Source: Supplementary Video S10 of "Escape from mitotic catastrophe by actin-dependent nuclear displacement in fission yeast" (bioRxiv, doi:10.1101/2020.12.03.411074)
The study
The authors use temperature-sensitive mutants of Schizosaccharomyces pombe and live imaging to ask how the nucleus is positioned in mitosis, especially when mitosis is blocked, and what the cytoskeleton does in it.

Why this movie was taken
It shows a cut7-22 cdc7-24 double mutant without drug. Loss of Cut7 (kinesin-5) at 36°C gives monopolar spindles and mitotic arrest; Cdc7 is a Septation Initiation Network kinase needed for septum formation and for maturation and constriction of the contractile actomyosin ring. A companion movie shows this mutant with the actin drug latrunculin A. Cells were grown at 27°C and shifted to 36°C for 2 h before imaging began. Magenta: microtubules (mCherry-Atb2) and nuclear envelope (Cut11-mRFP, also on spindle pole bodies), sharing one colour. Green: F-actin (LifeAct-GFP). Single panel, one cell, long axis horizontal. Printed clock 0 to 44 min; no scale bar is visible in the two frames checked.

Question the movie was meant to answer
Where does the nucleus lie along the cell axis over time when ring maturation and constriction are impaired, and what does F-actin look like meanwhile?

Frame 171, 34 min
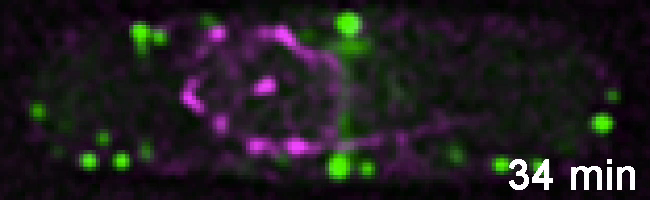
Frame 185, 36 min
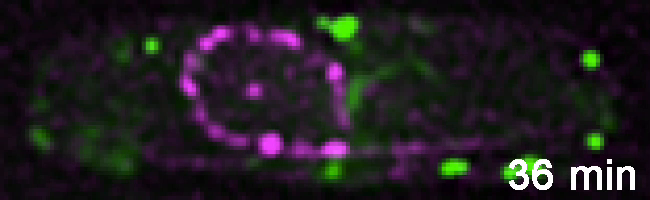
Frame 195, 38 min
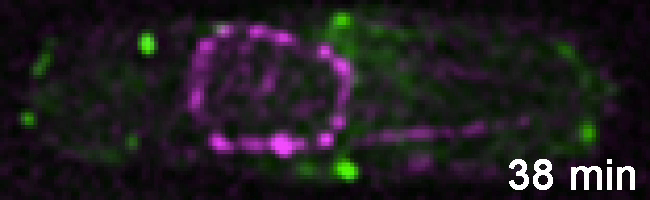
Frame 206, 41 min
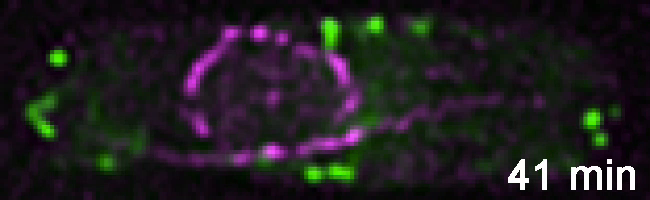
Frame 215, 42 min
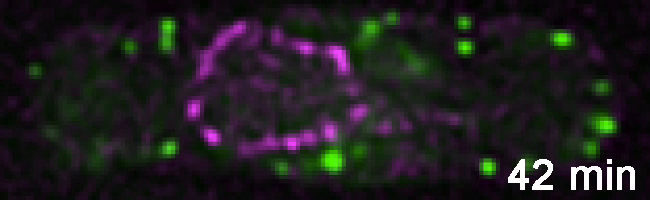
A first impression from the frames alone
A bright focus takes over on the nuclear rim as the central focus fades. Seen: from about 34-35 min one spot on the flank of the envelope becomes the brightest in the nucleus. It stays on that flank through 39 min, with an expanded or brighter patch still there at 40-41 min, and shifts to and fro along it. Over the same minutes the central focus shrinks at 35-36 min and becomes faint streaks by 38 min. The cytoplasmic line at 36 min is roughly continuous with this flank, and the long array at 41 min passes over a bright spot there. Established: interphase spindle pole bodies lie on the outside of the envelope and anchor cytoplasmic bundles, which can carry them to and fro. Inference: the poles may have moved to the rim as an organizing site on leaving mitosis, or a new envelope-attached site formed. Microtubule overlap or a cluster of nuclear pores would look similar. The notes do not follow this spot.

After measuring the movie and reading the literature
Central nuclear spot fades; edge spot briefly brightens
In one of one drug-free double-mutant yeast cells filmed, the bright spot inside the nucleus fades where it sits while one spot on the nuclear edge carries the largest bright area for four minutes; the cause was not tested.

The cause was not tested: there is no pole marker, no cell-cycle marker, and tubulin and Cut11 share one colour. The only proxy test available, whether the rim spot and the cytoplasmic microtubule line go together, came out weak to negative.

A cut7-22 cell cannot separate its spindle poles, so its spindle is a focus inside the outline of the nucleus. The question is whether, late in this movie, a spot on the nuclear rim replaces it.

Two changes are seen, in 1 of 1 cell. The central focus fades where it sits: its mean falls from 138 to 77 between 34 and 38 min while the median rim signal holds steady. A compact spot on the lower flank has the largest clipped area in 4 of 4 minutes at 35-38 min, 138-180 pixels, against at most 94 in the other 13 minutes of 28-44. The first reader's span of 34-41 min is too long. The two spots coexist at 34-36 min, which argues against one body moving from centre to rim.

Several measurements weaken the rim spot. Its peak does not stand out from the beaded rim (z 2.7-3.8, against 5.1 at 21 min and 4.6 at 29 min). A 166-pixel edge patch appears at 25 min and a 125-pixel one at 36. The cytoplasmic line is clearly above its control in only 2 of the 4 spot minutes, and is long at 28, 29, 41 and 43 min without the spot. The central focus also dimmed for one frame at 26 min and recovered, and a weak peak returns at 41.

Among the other movies the full pattern occurs in 0 of 5 opened, 4 of them scorable. The S2 cell loses its inner focus but gains no lasting rim spot. Two latrunculin-treated cells keep their focus, and one of these has rim-linked patches up to 261 pixels. A bright patch alone therefore means little.

My preferred, untested reading is exit from arrest (0.7), with the rim spot a microtubule bundle or overlap on the envelope (0.40). A chance Cut11 cluster (0.30) and a parted second pole (0.20) remain open. Loss of Cut11 from poles late in mitosis is known, as is bundle organization from the pole, envelope and microtubules in interphase.

The source shows this cell in Fig 3A: its 36 min panel contains both spots and its kymograph shows the central line ending, without comment in the text read. What is left as new is the order of events in one cell, a modest lead.

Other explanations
For the rim spot:
1. Chance cluster of Cut11/pores or an edge fold, 0.30. For: the rim is beaded throughout, z is higher at 21 and 29 min, a 166 px edge patch occurs at 25 min, and 1 of 2 LatA cells has patches up to 261 px. Against: 4 consecutive minutes on one flank.
2. A second pole that parted from the first and reached the rim, 0.20. For: would allow both spots to coexist. Against: no intermediate seen; central peak at 34 min is almost unchanged from 33 (217 v 225).
3. The same central body moves to the rim, 0.05. Against: both visible at 34-36 min, and the central one fades without travelling.
4. Focus shift explaining both spots, 0.05. For: central focus vanished for one frame at 26 min, and a weak peak returns at 41. Against: rim steady, gradual fall over 4 min.
Bleaching or display scaling is rejected for the central fade (rim median steady), but clipping prevents photometry of the rim spot.

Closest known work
Nearest for mechanism: PMC5981266 (opened, passages), review: Cut11 is recruited to the pole from prophase to mid-anaphase and the pole leaves the envelope at the end of mitosis. Same: expected loss of central Cut11. Differs: normal mitosis.
PMC7814194 (opened, passages): published source; same movie, no pole or rim-spot tracking.
PMC2989437 (opened, passages): interphase organizers at pole, envelope and microtubules; Mto1 at mitotic poles in cdc7-24 at 36C; no cut7 arrest exit.
PMC4918325 (opened, passages): cytoplasmic nucleation complexes dissolve in mitosis; no monopolar exit.
PMC2953530 (abstract only): mitosis without spindle microtubules; no such handover in the abstract.
Left as new: only the order of events, central fade overlapping a brief rim spot, in one cut7-22 cdc7-24 cell.

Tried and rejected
Peak-brightness z did not single out the rim spot; only area with persistence did. Ridge length and rim spot do not rise and fall together. Automatic nuclear outlining worked in 1 frame only, so motion is uncorrected. The flank kymograph shows many beads crossing, so identity after 39 min is insecure. The leftward line at 36 min was not confirmed by measurement; one script failed and was rerun. I dropped the argument that LatA cells are known to be "still arrested": that was inferred from their retained focus, which is circular. Eight searches of openly licensed papers found no report of this handover in cut7 mutants.

